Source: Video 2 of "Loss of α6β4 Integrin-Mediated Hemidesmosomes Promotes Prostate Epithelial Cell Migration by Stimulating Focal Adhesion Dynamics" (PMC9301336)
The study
The authors use CRISPR/Cas9 to deplete α6- or β4-integrin, the two subunits of the hemidesmosome integrin, in benign (RWPE1) and malignant (PC3) human prostate epithelial cell lines, and study cell migration and focal adhesions.

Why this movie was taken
It is one of six movies (S1–S6) used for single-cell tracking, apparently one per cell variant. The caption and frames do not name the variant; from the order used in the paper it is probably RWPE1 α6-integrin knock-out, but this is not certain. Cells were seeded sparsely on fibronectin-coated plates and left to settle for 15 h. Single panel, phase contrast, no fluorescent marker, 10x objective, 37 °C and 5% CO2. One image every 2 min for 3 h, which fits the 91 frames. No clock or scale bar is visible.

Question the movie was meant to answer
How do individual cells of this variant move over 3 h, in speed, directional persistence and distance, and what do their edges do?

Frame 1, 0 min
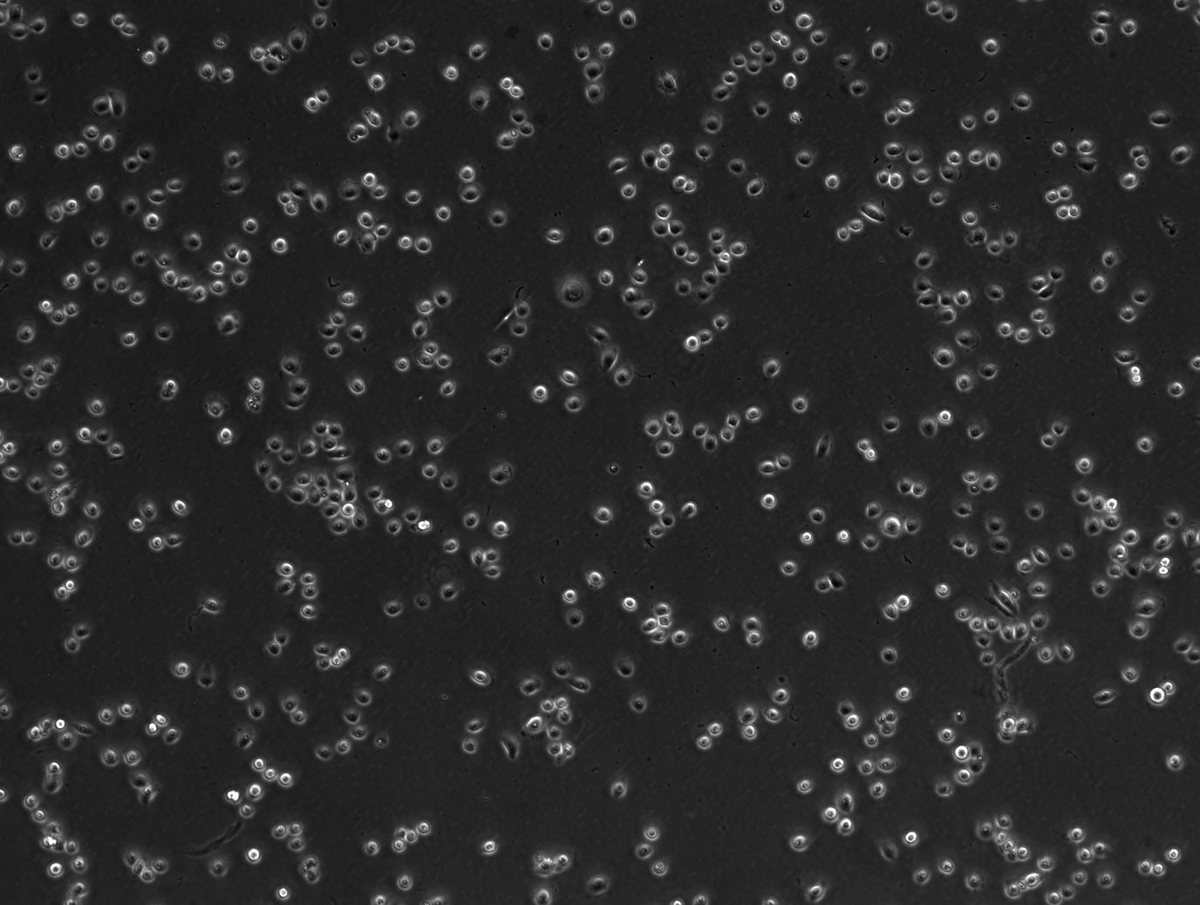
These are human prostate epithelial cells, probably RWPE1 lacking α6-integrin, plated sparsely on fibronectin so that each can crawl largely on its own. Normally, α6β4-integrin binds laminin, which epithelial cells can deposit themselves, and couples through plectin to keratin filaments, forming hemidesmosomes that steady the cell. Focal adhesions, built on other integrins such as the fibronectin-binding α5β1, instead connect to actomyosin and transmit traction as the lamellipodium advances. Since β4 pairs only with α6, losing α6 should abolish hemidesmosomes, and α6β1 as well. The movie asks how cells then move and work their edges when left mainly with focal adhesions.

After 15 h the population is attached but only modestly spread. Most of the several hundred cells have a compact, rounded body, many with a darker centre and a faint thin skirt around it, and few show an obvious front and rear. A minority are spindle-shaped or broadly flattened. Many cells sit in pairs or loose clusters, so contacts could also influence their paths. The few very bright, round cells are thick and weakly spread; they could be mitotic, dying or poorly attached, and the tight bright pairs may be recent daughters. Speed and persistence cannot be judged from a single frame.

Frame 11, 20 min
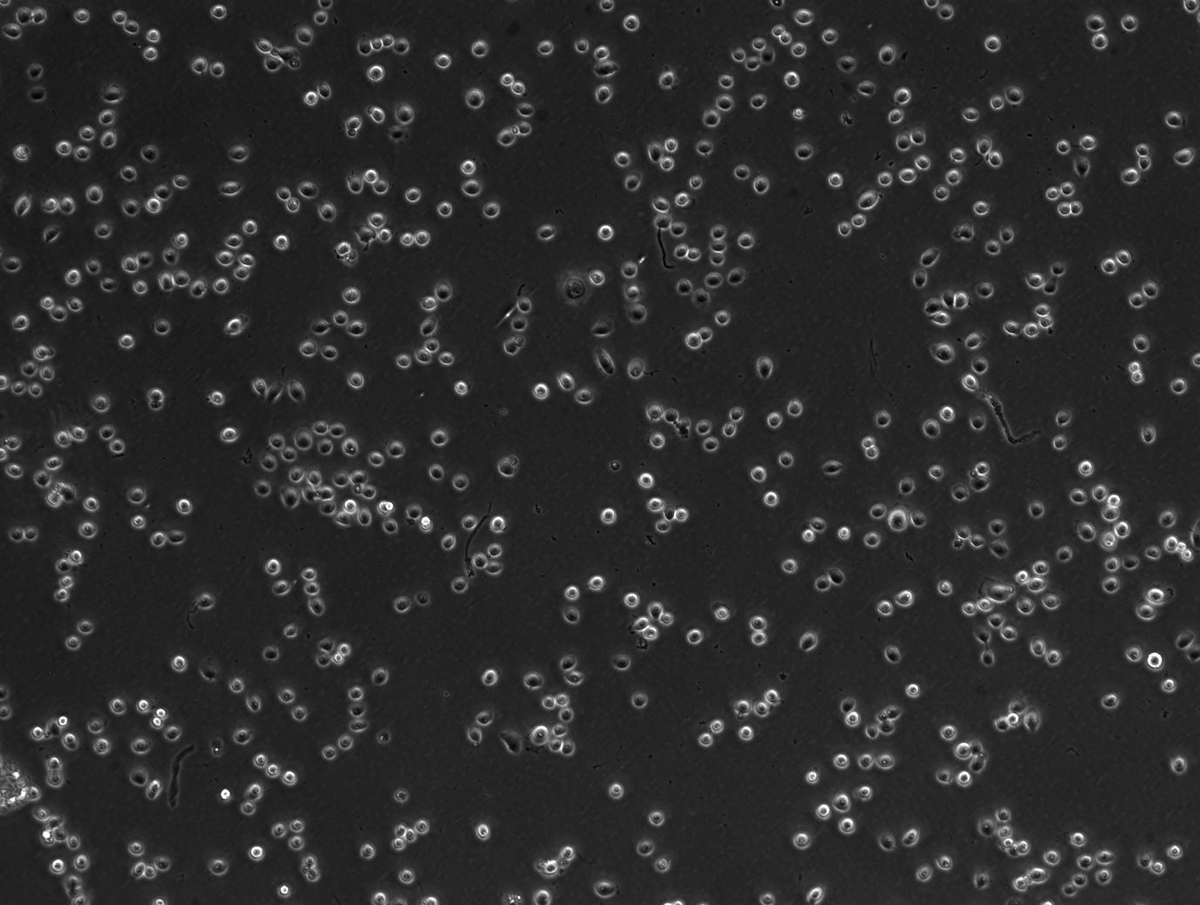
The cells are crawling slowly and largely on their own, without a shared direction. In 20 min most shift by well under a cell diameter and only the fastest tenth by close to one, so groups loosen or rearrange locally instead of streaming. Bodies alternate between compact, oval and teardrop shapes. One spindle-shaped cell beside the open central area shortens, rounds by about 16 min, then lengthens again roughly at right angles to its first axis, having meanwhile crawled about one and a half diameters. In the crowded region, a narrow spindle opens within 10 min into a broad cell with a thin, ruffled skirt on one side, and creeps about one diameter toward that skirt. Both suggest a rebuilt front, probably through Rac-driven protrusion and Rho/myosin-driven retraction with focal adhesions turning over, and neither shape change keeps the cell in place.

Most cells still look rounded with narrow skirts, so there is no general wave of spreading. The large, very flat cell near the centre stays put, as a broad adhesive footprint without a dominant front would allow.

The long, bending strands cross several cell lengths within minutes and are drifting material, so their travel is not migration. No division is clearly resolved, though a tight, bright pair near the crowded region spreads slightly, as new daughters would.

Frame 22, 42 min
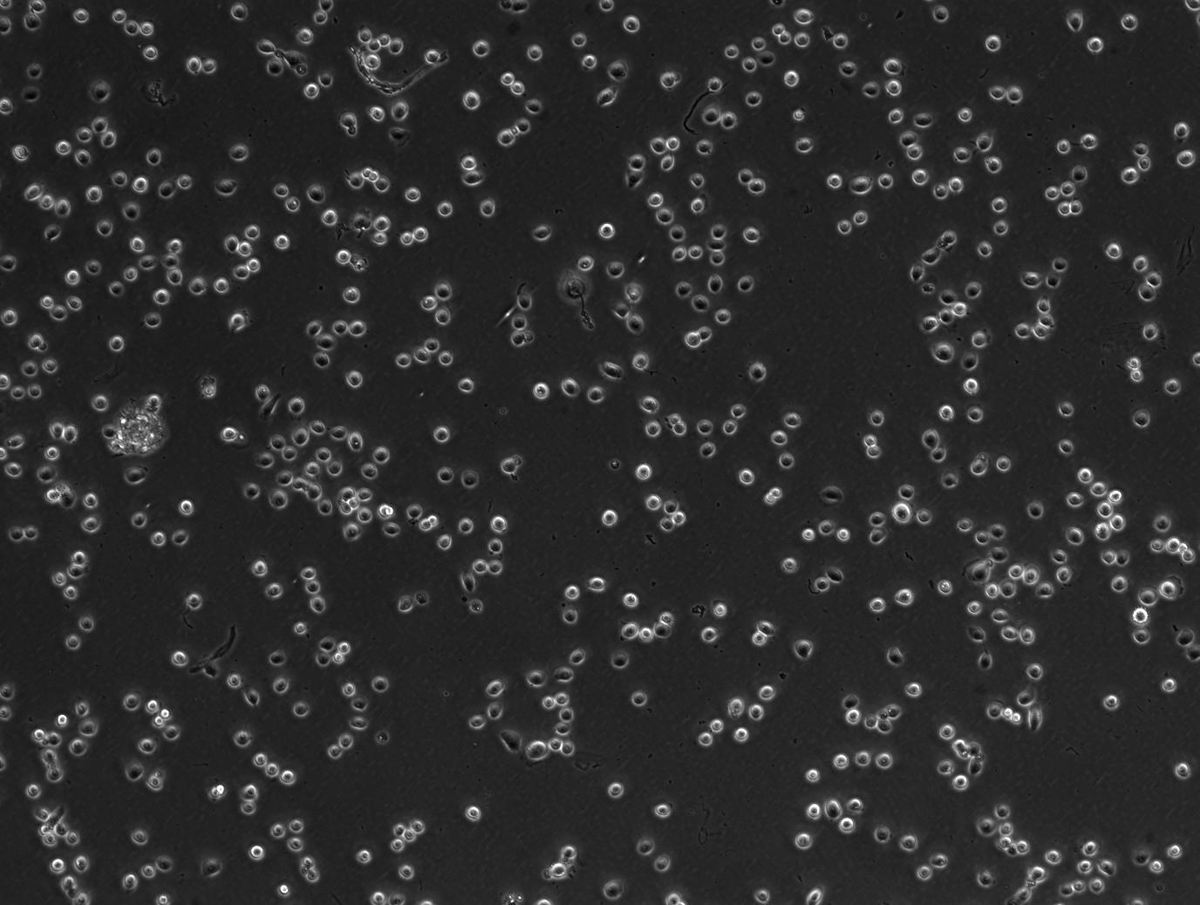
Several cells now divide, while the rest keep migrating as independent individuals. Between about 24 and 32 min four round, bright cells elongate, pinch at the middle and become two touching lobes: one at the left edge of the crowded region, one inside the compact island, one in the lower crowded region and one elsewhere. A fifth begins to elongate at 40 min. Probably a contractile actomyosin ring closes each furrow; the stages follow one another within 2–6 min, too quickly and regularly to be chance meetings. The daughters stay in contact.

Most other cells shift by less than a diameter over 22 min. The spindle cell beside the open central area goes on crawling, by nearly two diameters, rounding somewhat and then lengthening again with its long axis across its path. The broad cell in the crowded region also advances well over a diameter toward its ruffled skirt, shortening briefly near 42 min. Shape change thus accompanies travel in both.

One bright, rounded cell in the crowded region moves about three diameters. Its scalloped rim suggests blebs; it could be crawling on few adhesions or, being thinly attached, carried by flow.

The large granular clump, probably aggregated cells or debris, sweeps across and then reverses. It is floating: the cells it passes over mostly stay in place, showing that their adhesions hold. The central flat cell remains anchored.

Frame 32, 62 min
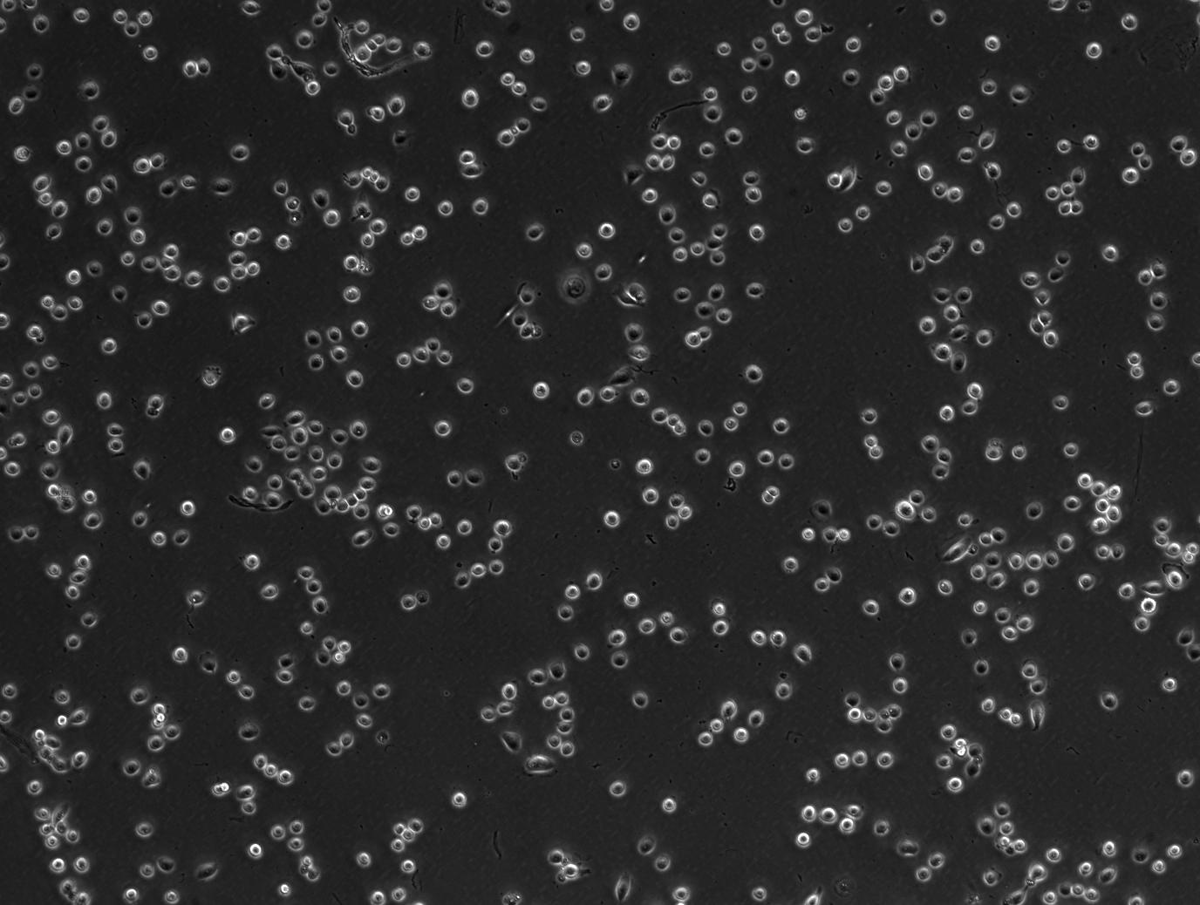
Some cells now crawl with a broad front that they keep for the whole interval. In the crowded region, the broad cell that has been advancing toward its ruffled skirt narrows by about 60 min into a spindle, yet travels nearly two diameters in these 20 min. Its long axis lies across its path and the ruffled margin stays on the advancing side. This resembles the sideways-elongated form of crawling keratocytes: protrusion probably runs along one long flank while myosin draws in the opposite one. In such a cell elongation is not a front-to-rear axis. The oval cell beside the open central area moves similarly, lengthening across its path until about 54 min, then compacting, and advancing more than a diameter. One variant alone cannot show whether losing α6 causes this.

Most other cells shift by well under a diameter, and the compact island reshuffles its members while staying in place. A bright cell in the lower crowded region finishes cleaving by 44 min, and the earlier daughter pairs remain in contact.

The floating clump drifts out of the field, leaving the cells beneath it essentially in place, so their attachment survives its passage. The central flat cell also stays anchored. One small granular cell with a mottled, irregular surface may be blebbing or dying, but at this magnification that is a guess.

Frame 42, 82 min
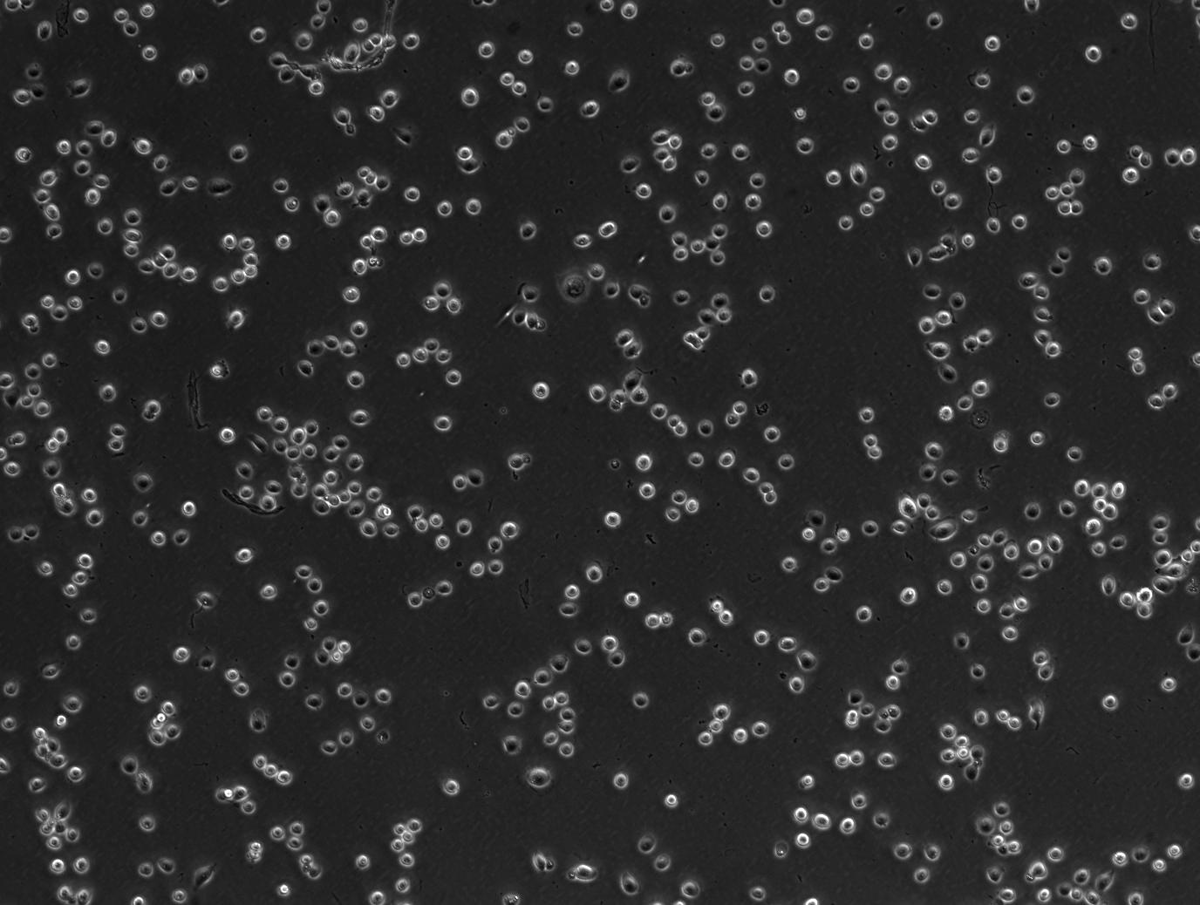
The broad-fronted cell in the crowded region changes shape while still advancing. It is a narrow spindle at first, then shortens and broadens into an oval after about 70 min, and moves roughly one and a half diameters in the direction it has followed since the start. Its course has been nearly straight for 80 min, over about six diameters, so losing its narrow form does not cost it its heading; the ruffled flank probably keeps protruding as the ends are drawn in. Elongation and travel are clearly separable, since another spindle in the lower crowded region keeps its form throughout yet barely moves. Adhesion at both ends may be holding it.

Most other cells shift by less than a diameter.

At the left edge of the crowded region, the daughters of the earlier division swing around each other and flatten, with a clear boundary between them. They have touched for almost an hour, either through slow abscission or ordinary cell–cell adhesion. A round cell away from the crowd elongates at about 78 min and is two-lobed by 82 min, a new division. It had hardly moved for an hour beforehand, as expected if mitotic cells withdraw their protrusions.

The compact island and the central flat cell stay anchored.

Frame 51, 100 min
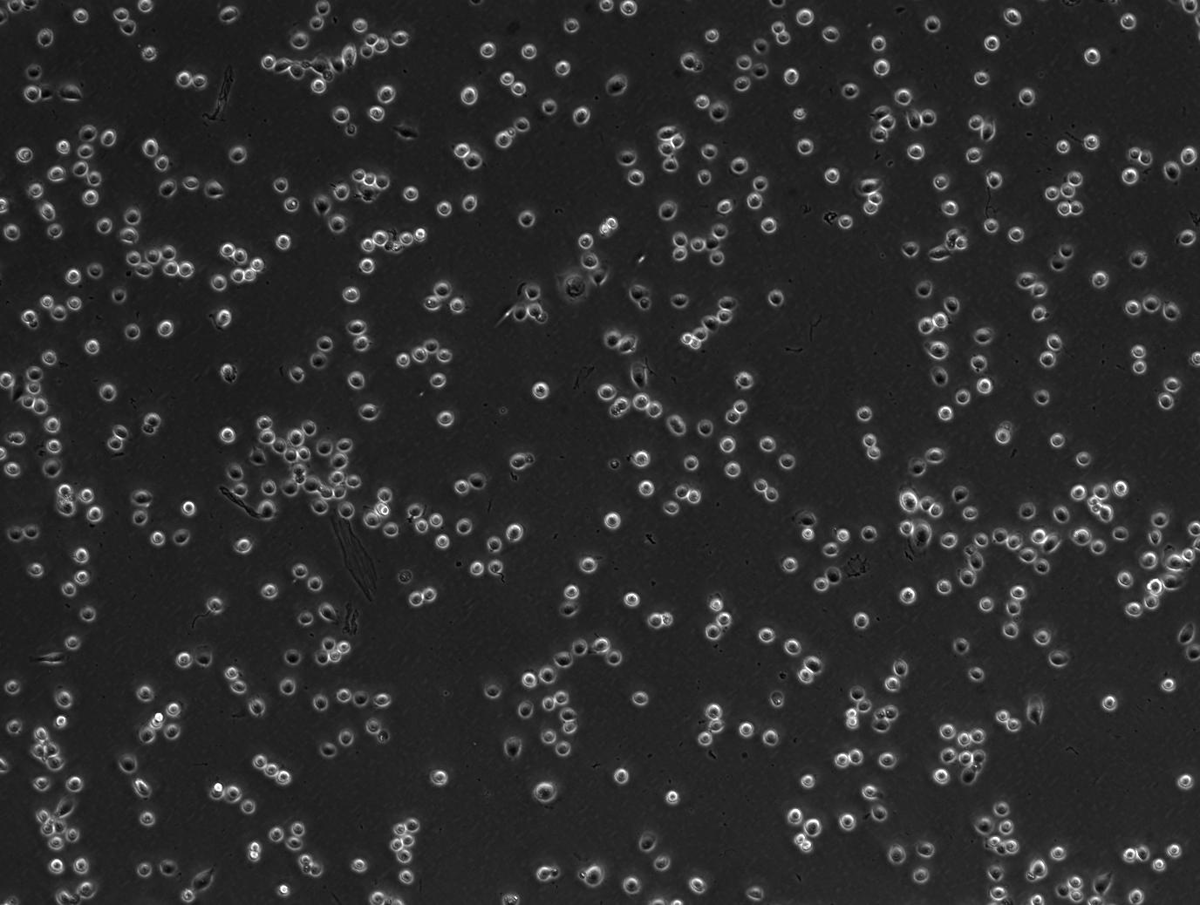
A migrating cell changes course beside its neighbours, and several cells divide. In the crowded region, the broad-fronted cell reaches a group of bright cells, swings its long axis toward upright within about 10 min, and shifts a little over a diameter as its path bends away from the direction it had held for 80 min. From about 96 min its ruffled skirt lies on the side facing away from the group. This fits contact inhibition of locomotion, in which contact suppresses protrusion and a new front grows on the free side, but one encounter cannot exclude spontaneous turning.

Just above the central flat cell, an oval bright cell is constricted by 84 min and clearly two cells by 86 min. Three others, one of them in the crowded region, cleave between about 82 and 100 min. Two of the four had stayed within a fraction of a diameter for an hour before, so part of the stationary population is probably cells in or near mitosis.

A small granular round cell travels about six cell diameters in roughly 12 min, while attached neighbours hardly move. It is probably detached and drifting, so it should be excluded from migration tracks.

The central flat cell and compact island hold their places. The anchored spindle begins to spread a broad skirt at one end without moving.

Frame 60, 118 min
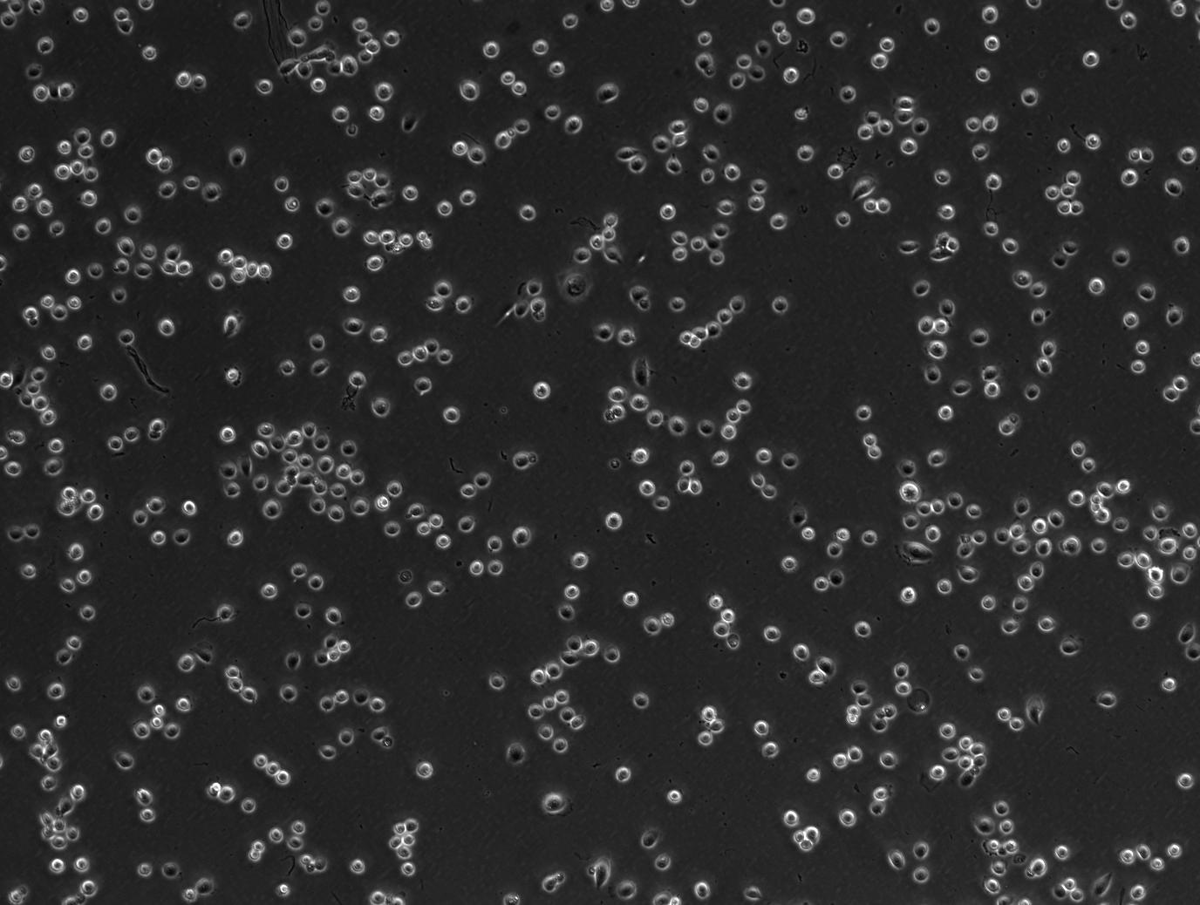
The cells remain slow, independent crawlers, and the broad-fronted cell in the crowded region settles on its new course. It starts upright beside its bright neighbours, becomes rounder by about 108 min, then lengthens crosswise by 112–116 min, moving about one diameter away from them. A ruffled skirt leads on the free side, and the long axis again lies mostly across the path. The rounder stage is therefore best read as rebuilding the front in a new direction: myosin probably draws in the old ends as adhesions release, while Rac-driven protrusion anchors new ones. The turn costs it directional persistence, but the cell goes on translocating.

Just above it, a large bright cell becomes more circular, with a speckled interior. It has been round and bright since the start, while slowly creeping and showing small ruffles at its margin, so recent rounding for mitosis is less likely than a thick, weakly spread cell. No division of it is seen.

Polarity elsewhere can last without travel: in the lower crowded region, the former spindle is now a teardrop with a broad skirt and a narrow end, but stays put. The central flat cell and compact island also remain in place. A thin-walled round body drifts past attached cells and should not be tracked as migrating.

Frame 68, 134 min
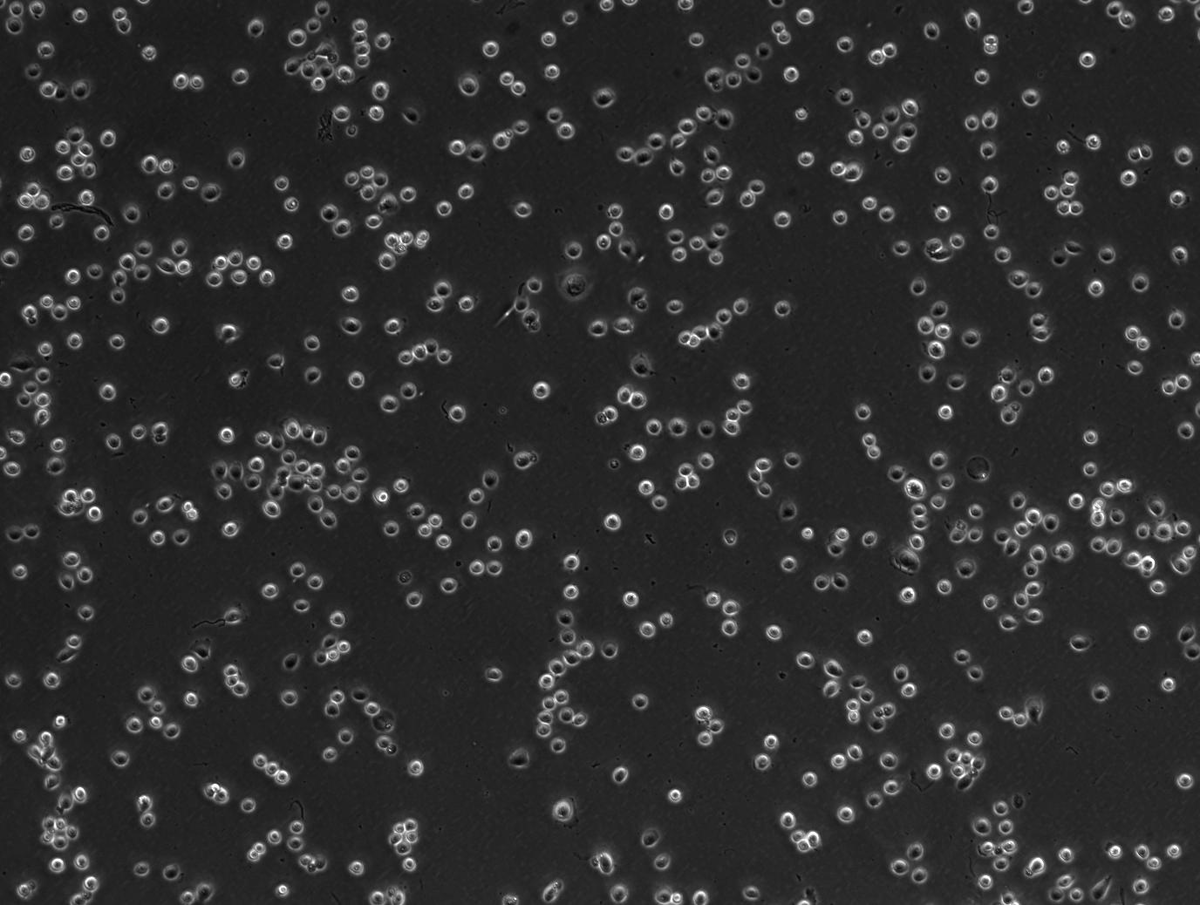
Two more cells divide while most others crawl slowly. One round bright cell elongates at about 120 min and is two-lobed by 122 min; another, in the upper right of the field, lengthens at 128–130 min and is cleaved by 132 min. Each had moved only a small fraction of a diameter during the previous hour, which strengthens the link between stillness and approaching division.

In the crowded region, the broad-fronted cell holds its crosswise axis until about 128 min, then shortens and becomes rounder by 134 min. It moves nearly a diameter along its new course meanwhile, its ruffled skirt still ahead, so the shortening is a change of form during travel. Myosin is probably drawing in the ends faster than they protrude. A short chain of neighbours comes close behind it, so contact could also contribute.

The speckled bright cell becomes slightly oval from about 126 min but shows no cleavage.

The thin-walled body drifts well over ten cell diameters across attached cells that stay put, confirming that it is floating. The teardrop cell and central flat cell remain anchored. The compact island rearranges internally without advancing, so its cells show local motility but no collective direction.

